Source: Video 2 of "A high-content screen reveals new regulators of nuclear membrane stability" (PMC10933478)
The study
The authors build a fluorescent reporter intended to reveal interphase nuclear membrane rupture in cultured human cancer cells, with automated image analysis, and use it in an siRNA screen for proteins that affect nuclear stability.

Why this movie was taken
It is part of the basic testing of the reporter, here in a mitotic cell. The cells are U2OS RuptR, a line that stably expresses an shRNA against LMNB1 (lamin B1) and two reporters. RFP-Cyto is luciferase fused to two red fluorescent proteins (118 kD), with no nuclear localization or export signal, designed to be cytoplasmic in interphase. GFP-Nuc is GFP with a nuclear localization signal. Panels, left to right: RFP-Cyto (grey), GFP-Nuc (grey), merge (RFP-Cyto magenta, GFP-Nuc cyan). Single confocal slices, 40x objective, one frame every 3 min; the printed clock (hh:mm) runs from 00:00 to 15:21. Scale bar 10 µm.

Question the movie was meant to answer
How are the two reporters distributed between nucleus and cytoplasm before, during and after mitosis, and how does this change over time?

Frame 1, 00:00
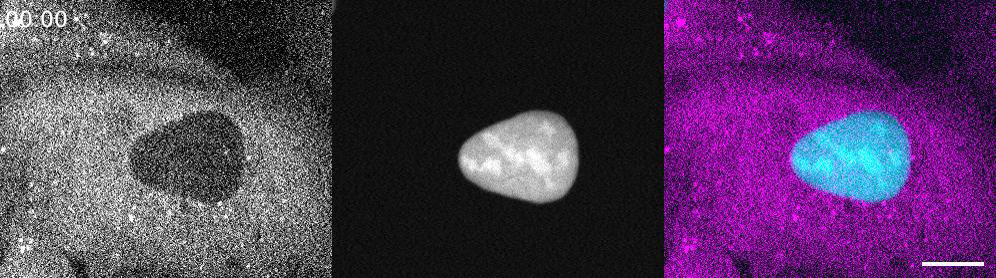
This U2OS cell is in interphase with its nuclear envelope sealed, so its two reporters sit in opposite compartments. GFP-Nuc fills the nucleus and is almost undetectable in the cytoplasm, while RFP-Cyto fills the cytoplasm and leaves a dark nucleus with the same outline. Nuclear pores are known to slow passive diffusion strongly above roughly 40-60 kD, so RFP-Cyto, at 118 kD and with no import signal, stays wherever it is confined. GFP-Nuc is small enough to leak out, and its nuclear enrichment therefore reports continuing importin- and Ran-driven import as well as an intact barrier. Its brighter internal patches are probably nucleoli, where basic localization signals often bind RNA. The weak RFP-Cyto signal over the nucleus may be out-of-focus cytoplasm or a small nuclear pool.

Lamin B1 depletion weakens the lamina and in other work favours blebs and rupture, but this nucleus, about 19 µm long and tapered at one end, has a smooth edge with no bleb or leak. Mitosis will test the reporters differently, because envelope breakdown should remove the barrier and let both mix. The question is how each is sorted afterwards: GFP-Nuc can be re-imported, whereas RFP-Cyto has no export signal, so any caught inside a reforming nucleus might persist there.

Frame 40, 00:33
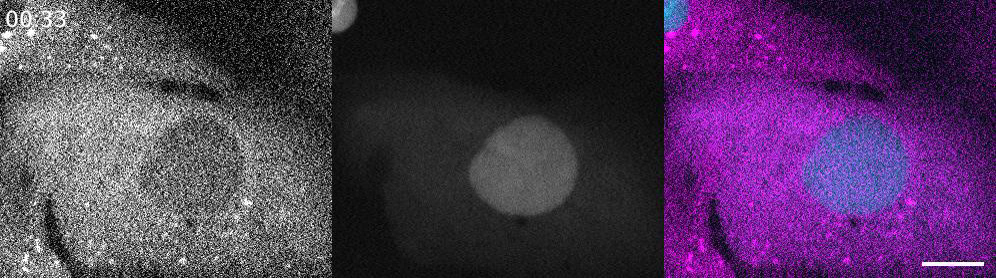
The cell goes through prophase and begins nuclear envelope breakdown, so the two reporters start to mix. The envelope holds until about 00:27: GFP-Nuc stays nuclear and RFP-Cyto excluded while the nucleus rounds up and then becomes deeply indented on one side. In other cells, dynein and centrosomal microtubules dent the prophase envelope this way, which is probably the cause here. The bright GFP-Nuc patches fade between about 00:15 and 00:27, before any clear leak, which fits nucleoli disassembling as CDK1 shuts down rRNA transcription and supports their earlier identification.

The barrier fails in steps. At 00:30 the nucleus loses about 15% of its GFP-Nuc and a faint cytoplasmic haze appears, while the much larger RFP-Cyto is still shut out. In human cells NUP98 leaves the pores first and makes them permeable (PMC10355831), so leaky pores could explain why the small reporter crosses first. By 00:33 nuclear GFP-Nuc has about halved, RFP-Cyto partly fills the nucleus and the dent has relaxed, suggesting larger openings. Interphase rupture would also leak, but the preceding nucleolar loss and the gaps opening at the cell's edges favour mitosis.

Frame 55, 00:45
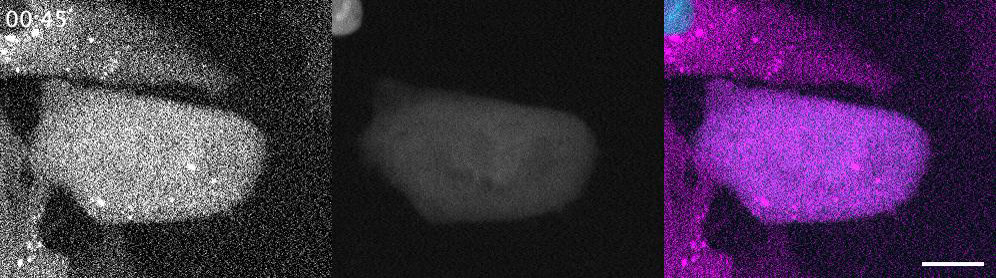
The cell completes its loss of nuclear compartmentation and then rounds up for mitosis. By 00:36, one time point after the partial leak, RFP-Cyto has filled the former nucleus and GFP-Nuc has spread through the cell, so even the 118 kD reporter now moves freely. A neighbouring nucleus keeps its GFP-Nuc, which rules out bleaching as the cause.

A central domain where the nucleus was stays about 1.4-1.6 times richer in GFP-Nuc through 00:45, with RFP-Cyto at least as bright there as around it. That argues against a surviving barrier. A thicker or organelle-free region would raise both reporters alike, yet GFP-Nuc exceeds RFP-Cyto, so it probably binds the chromosomes weakly. In other cells an NLS or equivalent positive charge is enough to draw a small fluorescent protein to mitotic chromosomes without import (PMC6353955). The small round spot dark for both reporters was already beside the nucleus at 00:33, so it is probably a vacuole or droplet, not chromatin.

Retraction comes after mixing and is fastest from 00:39 to 00:45, as the spread margin withdraws into a compact body. Cortical actomyosin and loosened adhesions probably drive it. RFP-Cyto's brightening likely reflects the cell thickening through the slice, rather than new synthesis.

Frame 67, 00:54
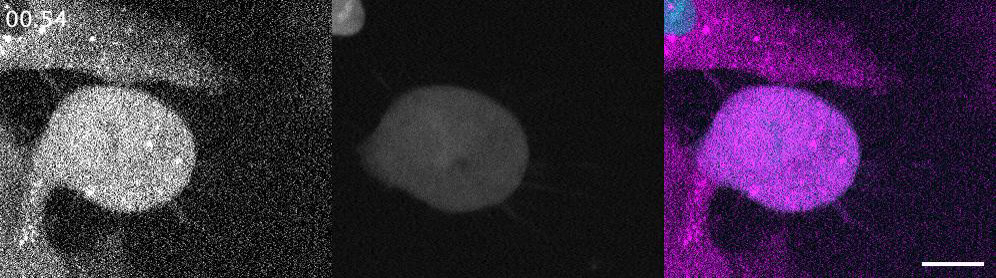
The cell keeps rounding while its chromosomes probably gather into a plate. From about 00:51 the central GFP-Nuc-rich domain narrows, and by 00:54 it is a band lying across the cell where RFP-Cyto is about 10% lower than around it. That opposite pairing is what chromosomes should give if GFP-Nuc binds them weakly and their bulk leaves little room for the 118 kD reporter. It does not need an envelope: elsewhere both reporters stay mixed, so no working nuclear barrier has returned. The small round dark spot lies off this band and is not part of it.

The free end withdraws at about 1.2 µm/min, shortening the long axis from about 38 to 27 µm with little narrowing. The opposite end, beside the neighbouring cell, moves less and tapers to a point, so adhesion is probably being lost unevenly. From 00:48 the withdrawing margin leaves thin processes behind, and by 00:54 they radiate from several sides. These are retraction fibres, membrane tethers to remaining adhesion sites, and the faint GFP-Nuc inside shows they stay continuous with the cytoplasm. In other cells such fibres help orient the spindle and guide respreading. Rising cortical tension and osmotic pressure probably drive the rounding.

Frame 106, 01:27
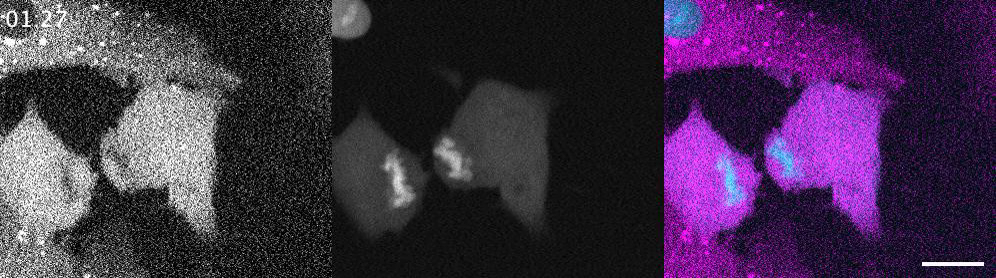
The cell completes chromosome segregation and cytokinesis, and its daughters begin rebuilding nuclei. Until 01:09 a thin band about 11 µm long, GFP-Nuc about 30% richer and RFP-Cyto about 10% poorer than around it, marks the probable metaphase plate edge-on. At 01:12 the band opens into two joined lines, so anaphase has begun. By 01:15 two parallel chromatin masses lie about 8 µm apart, and by 01:18 about 10 µm apart across a deep furrow, presumably closed by an actomyosin ring. The daughters look separate by 01:21, though a midbody bridge could lie outside the slice.

RFP-Cyto exclusion deepens abruptly with anaphase, to roughly two-thirds of the cytoplasmic level by 01:18. It therefore grows out of the exclusion already seen on the plate and comes before any sign of import. Tight clustering of chromosomes in late mitosis is known to keep large cytoplasmic components out of the new nuclei, and fails without Ki-67 (PMC8786303), which could explain the step. GFP-Nuc changes little until 01:21, rises slightly by 01:24 and reaches about three times the cytoplasm by 01:27, far beyond the weak chromosome binding of metaphase. Import through a re-forming envelope has probably resumed. Both daughters are already respreading with angular edges.

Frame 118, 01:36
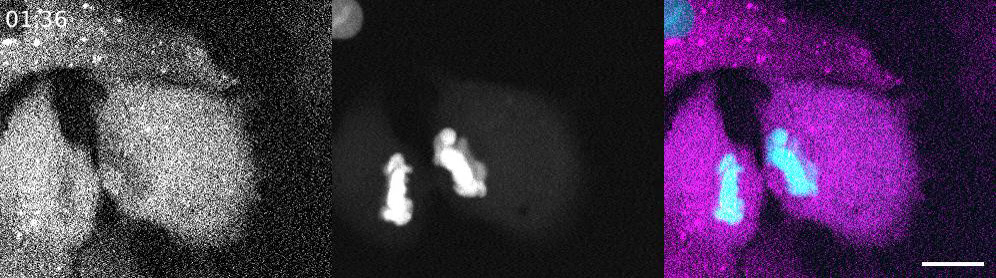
Both daughters rapidly restore nuclear import. GFP-Nuc rises at every time point in the two nuclei together while cytoplasmic GFP-Nuc falls to about half or less of its 01:27 level, so the existing pool is being relocated. RFP-Cyto stays fairly bright in the cytoplasm, so thinning of the spreading cells cannot explain most of that loss. Nuclear pores and a Ran gradient are probably working again. Chromatin binding alone now seems unlikely as the main cause.

RFP-Cyto exclusion meanwhile weakens slightly: the nuclei go from about 65% of the cytoplasmic level at 01:27 to about 70-75% as they more than double in area. Widening nuclei should show less in-plane blur, not more, so some RFP-Cyto may be entering the space opened as chromatin decondenses, perhaps before the envelope is fully sealed. Cytoplasm spreading over the nuclei could also contribute.

The nuclei lengthen to about 12 µm and fill out, probably as decondensation and import swell them. Their lobes are common in newly formed nuclei, so lamin B1 loss need not be responsible. The daughters keep respreading: the right-hand cell's free margin advances about 0.5 µm/min and its concave edges fill in, probably through actin-driven protrusion.

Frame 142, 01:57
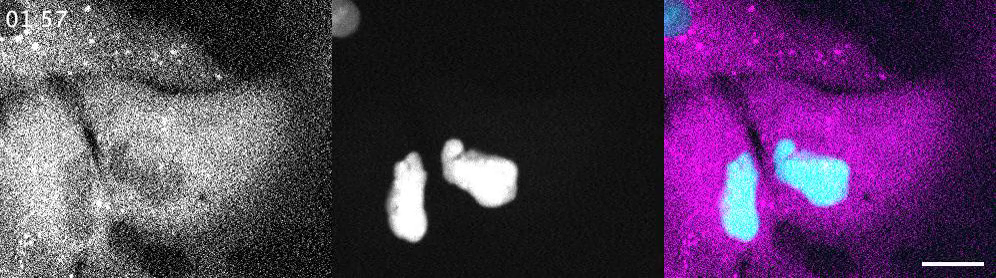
The daughter nuclei inflate by roughly 40-50% in area between 01:36 and 01:57, growing proportionally more in width than in length. Continued import, water entry and chromatin decondensation probably drive this, with membrane supplied from the ER. The nuclear edges also smooth out, as expected if the envelope is filling. The lobe on the right nucleus persists and holds GFP-Nuc, so it too is probably enclosed and import-competent.

Cytoplasmic GFP-Nuc has lost about 80% of its mitotic level by 01:48 and about 90% by 01:57, and is still falling, so most of the pool has been recaptured. Nuclear GFP-Nuc is near display saturation, which hides any further rise.

RFP-Cyto exclusion is at its weakest around 01:42-01:45, when the nuclei read about 80% of the surrounding cytoplasm, and recovers to about 75% by 01:57, more clearly in the right nucleus. A pool of the 118 kD reporter is therefore probably caught inside the inflating nuclei, although cytoplasm above or below could add to it. Once exclusion recovers, the nuclei grow without visibly taking up more, which supports a selective barrier even with lamin B1 depleted.

The right daughter's free margin advances more slowly, about 0.25 µm/min, and the gap between the daughters narrows.

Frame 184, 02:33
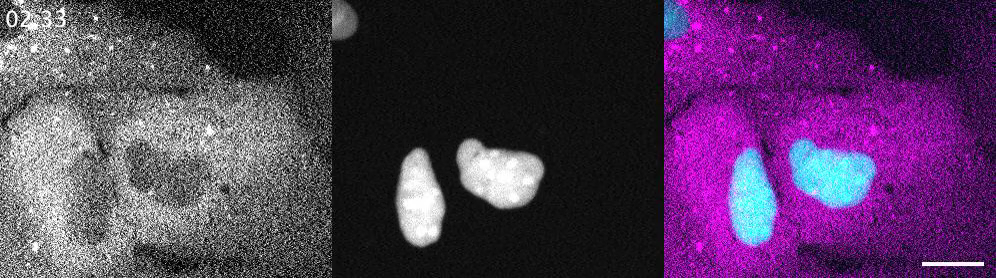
The daughter nuclei keep swelling as interphase organisation returns, and their GFP-Nuc becomes diluted rather than lost. Each gains about a quarter in area, mostly in width: the left nucleus goes from about 6 to 7.5 µm wide, and the right broadens by about 1 µm with little change in length. Nuclear GFP-Nuc falls out of saturation while its summed signal does not fall, and the cytoplasm sinks to its pre-mitotic level by about 02:30. A neighbouring nucleus does not dim similarly, which argues against bleaching, although nuclear flattening may contribute.

Bright GFP-Nuc patches emerge from about 02:15 and are discrete by 02:33, resembling those lost in prophase. They are probably nucleoli reassembling, although saturation may have hidden them earlier.

RFP-Cyto now leaves clear dark outlines over both nuclei, including the right one's lobe, which supports the lobe being enclosed. The nuclei still read about two-thirds of the cytoplasmic level, against about 40% before mitosis, so a trapped pool may be substantial. Its fall matches the growth in nuclear area, as expected if a pool that cannot be exported is diluted, with less out-of-focus cytoplasm perhaps helping. The small notches in the left nucleus fade and the right lobe's neck broadens, consistent with envelope expansion smoothing out folds.

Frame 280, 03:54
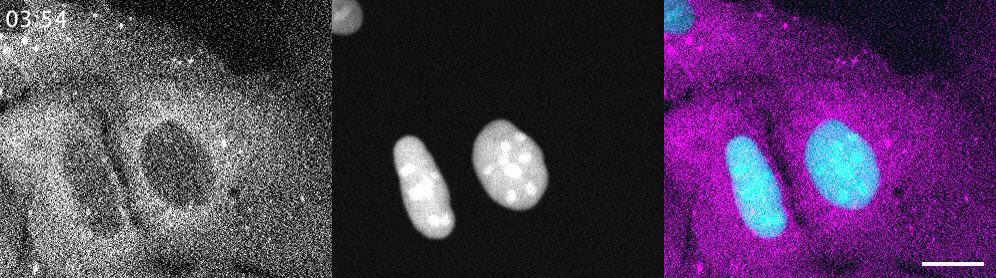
The right daughter nucleus turns its lobed shell into one nearly smooth compartment and rotates as it does so. Its lobe opens into the main body mostly by 03:00, then the last notch fades by about 03:42, leaving an oval of roughly 15 by 11 µm. The lobe was absorbed without losing GFP-Nuc, so it was probably part of the same sealed nucleus, inflated as import, chromatin decondensation and added membrane drew out the fold. Lamin B1 depletion has not prevented this recovery. Its GFP-Nuc patches keep their mutual arrangement while circling together by about 35°, so the whole nucleus turns, probably under cytoskeletal force.

The left nucleus instead lengthens by about 2 µm at nearly constant width and tilts alongside the border with its sister, its patches turning about 15° the other way. Cytoskeletal forces or cell crowding probably shape it, although it could also be moving through the slice.

The patches sharpen against a dimming nucleoplasm, as expected of maturing nucleoli. Nuclear RFP-Cyto keeps sinking, to about half of the cytoplasmic level, slightly lower in the right nucleus than the left; continued dilution of a trapped pool would do this. GFP-Nuc stays undetectable in the cytoplasm, so neither nucleus shows a rupture.

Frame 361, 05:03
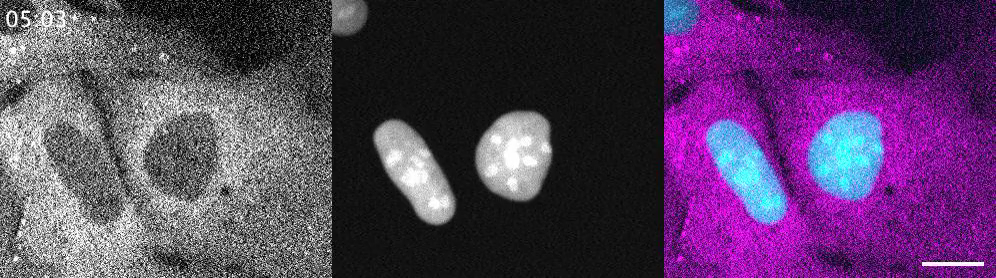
Both daughter nuclei hold their barrier while the cytoskeleton probably turns and reshapes them. The right nucleus rotates roughly 50°, faster after 04:39: its GFP-Nuc patches circle together, so the nucleus itself is turning. In other cells, dynein, microtubules and actin pulling through LINC complexes drive such rotation. The left nucleus tilts the other way, staying parallel to the border with its sister, and from 04:39 is slightly waisted on its far side.

The right nucleus does not stay smooth: a shallow shoulder is visible at 04:06, and by 05:03 that side is flattened and notched. This may be residual folding or new force on a soft, lamin B1-poor envelope.

Two central patches appear to merge by 05:03, fitting liquid-like nucleolar fusion, though one slice cannot exclude overlap. Both nuclei keep growing, and RFP-Cyto exclusion looks sharper in the left nucleus too, where the reading drops most at its wider end. That gradual decline fits dilution of a trapped pool, while the higher reading at the narrower end points to overlapping cytoplasm there. Cytoplasmic GFP-Nuc remains undetectable, so this deformation causes no visible rupture.

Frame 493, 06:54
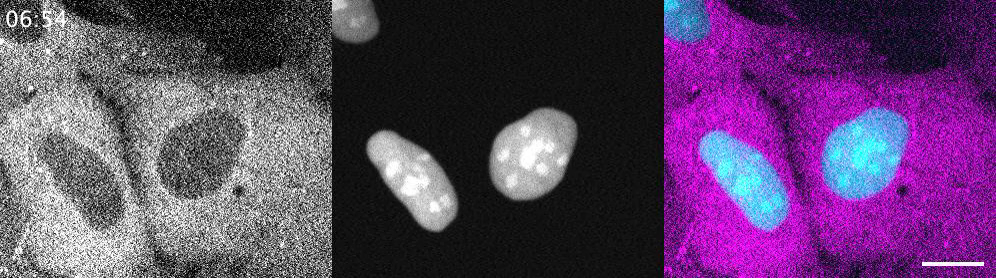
Both daughter nuclei stay sealed while being deformed, and the right one recovers quickly. Its flattened, notched side is smooth by 05:21. At 05:39 the nucleus stretches away from its sister, with fresh indentations on two sides, and these relax by 05:57 to leave an oval. A shallow shoulder returns from 06:33. Dents this brief and changing fit fluctuating cytoskeletal force on a compliant, lamin B1-poor envelope, with lamin A/C and chromatin probably helping it spring back. They make residual mitotic folding less likely.

The right nucleus also turns a further 30°, judged from its GFP-Nuc patches, and lengthens to about 16 µm. The rapid post-mitotic growth now ends: the left nucleus gains about 10% in area and stops by about 06:15, and the right slows at about the same time. Import and water entry have probably come close to balance with the cell's supply. A concavity near the left nucleus's narrower end persists, so it may be held by steadier local force.

Two touching patches in the left nucleus remain distinct throughout, so contact need not mean rapid nucleolar fusion, and my suggested merger is less certain. Cytoplasmic GFP-Nuc stays undetectable and RFP-Cyto excluded, so no rupture is visible.

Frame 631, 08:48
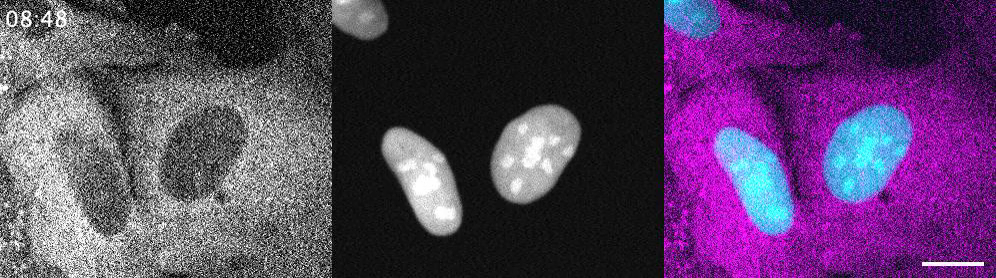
Both daughter nuclei keep their barrier while deformation eases and the right one swings back and forth. The left nucleus bends at its narrower end by 07:12, with a dent facing its sister; this mostly fills out by 08:48 while the nucleus turns about 10°. The right nucleus reverses its earlier rotation: its GFP-Nuc patches turn back about 18° by 07:48, hold there until about 08:24, then return most of the way, for a net change near 6-8°. The force turning it has changed sign rather than simply weakened. It dents mildly between about 07:51 and 08:30, then smooths.

The left nucleus's touching patches no longer stay distinct: their boundary blurs around 07:51 and they form one compact block by 08:48. This fits slow nucleolar fusion, although overlap in one slice remains possible.

RFP-Cyto exclusion weakens in the left nucleus from about 07:42, only at the narrower end. When nuclei of this line rupture in the paper's other movies, GFP-Nuc floods the cytoplasm and RFP-Cyto fills the whole nucleus evenly. Neither happens here, so cytoplasm above or below a thin or tilted nuclear end is more likely.

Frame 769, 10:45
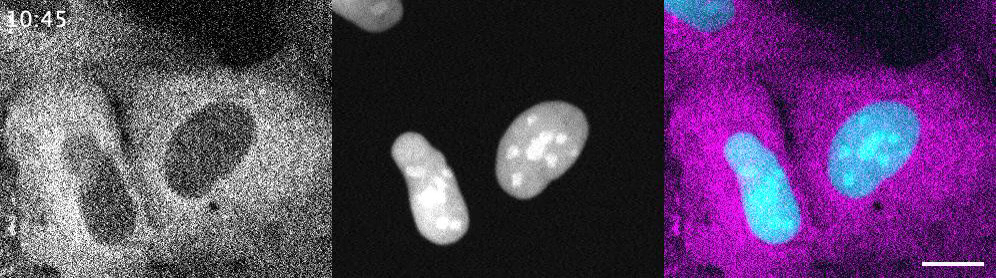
The left daughter nucleus becomes more strongly waisted without visibly losing its barrier. Its main body widens only slightly, to about 8.5 µm, at nearly constant length, while the waist narrows from about 8 to 7 µm and leaves a knob about 6 µm across at the narrower end. The outer concavity persists, while the sister-facing dent forms at 09:06, largely eases by 09:27 and returns by 10:45. Cytoskeletal constraint on a lamin B1-poor envelope is a likely cause, although tilting through the slice could contribute.

RFP-Cyto is well excluded from the body but still weakly from the knob, where GFP-Nuc is also dimmer. This supports cytoplasm above or below a thin or tilted end; a mobile protein leaking through a rupture should not remain there for hours. GFP-Nuc also remains undetectable in the cytoplasm. In the right nucleus RFP-Cyto slowly approaches the mother nucleus's low level, about nine hours after division, which fits gradual dilution or loss of a trapped pool.

The GFP-Nuc block at the wider end of the left nucleus separates into two patches by 09:48, so my suggested slow fusion was probably overlap. The right nucleus notches and stretches transiently near its far end, then returns to an oval with a shallow dent, showing continued compliance.

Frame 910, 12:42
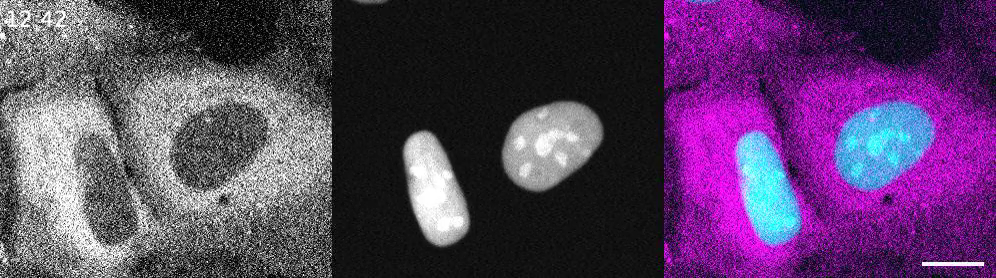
The left daughter nucleus loses its waist and keeps its barrier, so the constriction was elastic and reversible. The dent facing its sister is gone by 11:06, while the outer concavity lingers. A mild waist returns at 12:24, and by 12:42 the nucleus is a smooth rod about 19 µm long. Changing cytoskeletal forces on a soft, lamin B1-poor envelope remain the likely cause.

The former knob also becomes clearly poor in RFP-Cyto from about 12:03, and its GFP-Nuc evens out with the body. With no export signal, RFP-Cyto should not be cleared so readily from an intact nucleus. This strengthens the view that the knob was thin or tilted, with cytoplasm sharing the slice, and not leaky. RFP-Cyto meanwhile brightens around this nucleus, probably because the cell is narrowing and thickening.

The right nucleus dents briefly, then its long axis swings about 15-20° while its GFP-Nuc patches turn less, suggesting mainly envelope reshaping. GFP-Nuc remains undetectable in the cytoplasm.

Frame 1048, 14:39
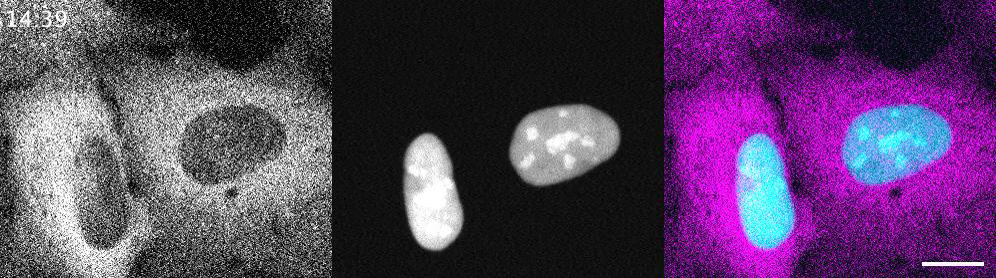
Both daughter nuclei remain sealed while they turn and flex. The right nucleus lengthens to about 18 µm and swings its long axis roughly 20° toward its sister's side-on direction; this time its GFP-Nuc patches turn about 15-20° with it. That indicates rotation of the whole nucleus, unlike the mainly envelope reshaping before. A shallow flat shoulder shows from about 13:42 to 14:21, then softens. The left nucleus turns about 10° and gains a mild waist by 13:21, which comes and goes before the nucleus broadens, again fitting shifting cytoskeletal force on a soft envelope.

GFP-Nuc dims in both nuclei at 13:21 and recovers by 13:42 without appearing in the cytoplasm, and RFP-Cyto dims with it, so a focus or illumination change is likelier than two simultaneous ruptures. That dimming also resolves the left nucleus's probable nucleoli as distinct patches, so their later apparent joining may be saturation or overlap.

RFP-Cyto exclusion weakens again at the left nucleus's narrower end, and from about 13:42 also slightly in the right nucleus, chiefly toward its sister-facing end. The change is slow and one-sided, with no GFP-Nuc outside, so overlapping cytoplasm fits better than a leak.

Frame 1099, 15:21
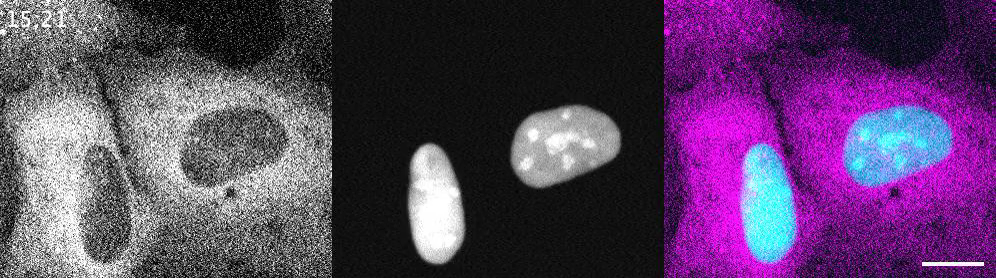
Both daughter nuclei end the movie with their barriers intact while still being moved and bent. The left nucleus shifts about 2 µm along its long axis, away from its narrower end. Its GFP-Nuc patches travel with it, so the whole nucleus is moving, probably pulled or pushed by microtubule motors or actin. Its mild waist largely smooths out. The right nucleus dents beside one patch on its sister-facing side at 14:45, is drawn into a blunt corner by 15:00 and is round again by 15:06. That quick recovery again fits a compliant lamin B1-poor envelope.

GFP-Nuc remains undetectable in the cytoplasm, and RFP-Cyto is again clearly excluded at the left nucleus's narrower end. The right nucleus stays slightly paler in RFP-Cyto, in uneven streaks and strongest toward its sister. In this line's ruptures, RFP-Cyto instead fills the nucleus evenly and stays for an hour or more after GFP-Nuc is re-imported, so overlying cytoplasm is likelier, though a very small leak cannot be excluded.

The reporters therefore mixed only in mitosis: RFP-Cyto was already thinner on the compact chromosomes, GFP-Nuc import followed about 15 minutes after anaphase began, and nuclear RFP-Cyto then faded over many hours, with no interphase rupture visible.

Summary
Interphase U2OS cells keep the reporters apart with a sealed nuclear envelope: active import probably concentrates GFP-Nuc in the nucleus, while 118 kD RFP-Cyto is too large to diffuse readily through pores. This cell kept that order until about 00:27. GFP-Nuc began to leak at 00:30, RFP-Cyto entered by 00:33, and both had essentially mixed by 00:36. As the cell rounded up, a band weakly rich in GFP-Nuc and poor in RFP-Cyto appeared by 00:54, probably the chromosomes gathering into a metaphase plate. Anaphase began at 01:12, and by 01:18 two chromatin masses lay about 10 µm apart with RFP-Cyto down to about two-thirds of the cytoplasmic level. GFP-Nuc rose sharply by 01:27, and the cytoplasm had lost about 90% of it by 01:57, so the existing pool had been recaptured. While the nuclei inflated, RFP-Cyto exclusion first weakened, to about 80% of cytoplasm at 01:42-01:45, then improved over many hours. The right nucleus absorbed its lobe by about 03:42, and rapid growth ended near 06:15. For the remaining hours both nuclei rotated, dented and recovered, probably under cytoskeletal force, without visible GFP-Nuc leakage despite the lamin B1 shRNA.

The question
The movie answers the question clearly for the pattern and fairly well for timing. Before mitosis, GFP-Nuc is nuclear and RFP-Cyto cytoplasmic (00:00-00:27). During mitosis both spread through the cell (00:30-01:24), except that chromosomes hold slightly more GFP-Nuc and less RFP-Cyto. Afterwards the two recover at very different speeds. GFP-Nuc is mostly nuclear by 01:48, and its cytoplasmic level is back to normal by about 02:30. Nuclear RFP-Cyto reads about two-thirds of cytoplasm at 02:33, about half by 03:54 and about 40% in the right nucleus near 11:36, close to the mother's level. That slow decline is what a trapped pool without an export signal should show, although less out-of-focus cytoplasm could contribute. Locally weak RFP-Cyto contrast, as in the left nucleus at 08:48 and the right after 13:42, is probably overlapping cytoplasm. A brief rupture between time points should have left lasting nuclear RFP-Cyto, as it does in this line's rupture movies, so only very small leaks remain possible. One division in noisy single slices cannot show variation among cells.

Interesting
1. RFP-Cyto exclusion starts on compact chromosomes, deepens at anaphase before import resumes, and then partly reverses as the nuclei inflate. Chromosome clustering may expel large proteins, and decondensation before complete sealing may let some back in. The sequence is fairly certain; entry versus overlying cytoplasm is not. Faster three-dimensional imaging with chromatin, pore and ESCRT markers, with and without Ki-67 or CHMP7 depletion, could test it.

2. The nuclei notched and waisted repeatedly, some dents lasting minutes, and the right one turned in one direction, swung back about 18° and resumed. The envelope may be soft yet elastic, protected by lamin A/C and chromatin. The recovery is well supported; its link to lamin B1 loss is not, without a control. Compare control and rescued cells, confirm depletion, and disrupt LINC complexes, actin or microtubules.

3. Bright GFP-Nuc patches faded before envelope breakdown (00:15-00:27) and were discrete again by 02:33. They are probably nucleoli, so the reporter may also track nucleolar disassembly and assembly. The timing is fairly certain except that saturation could have hidden earlier return; identity is moderately certain. Co-image fibrillarin or nucleophosmin, and inhibit RNA polymerase I.

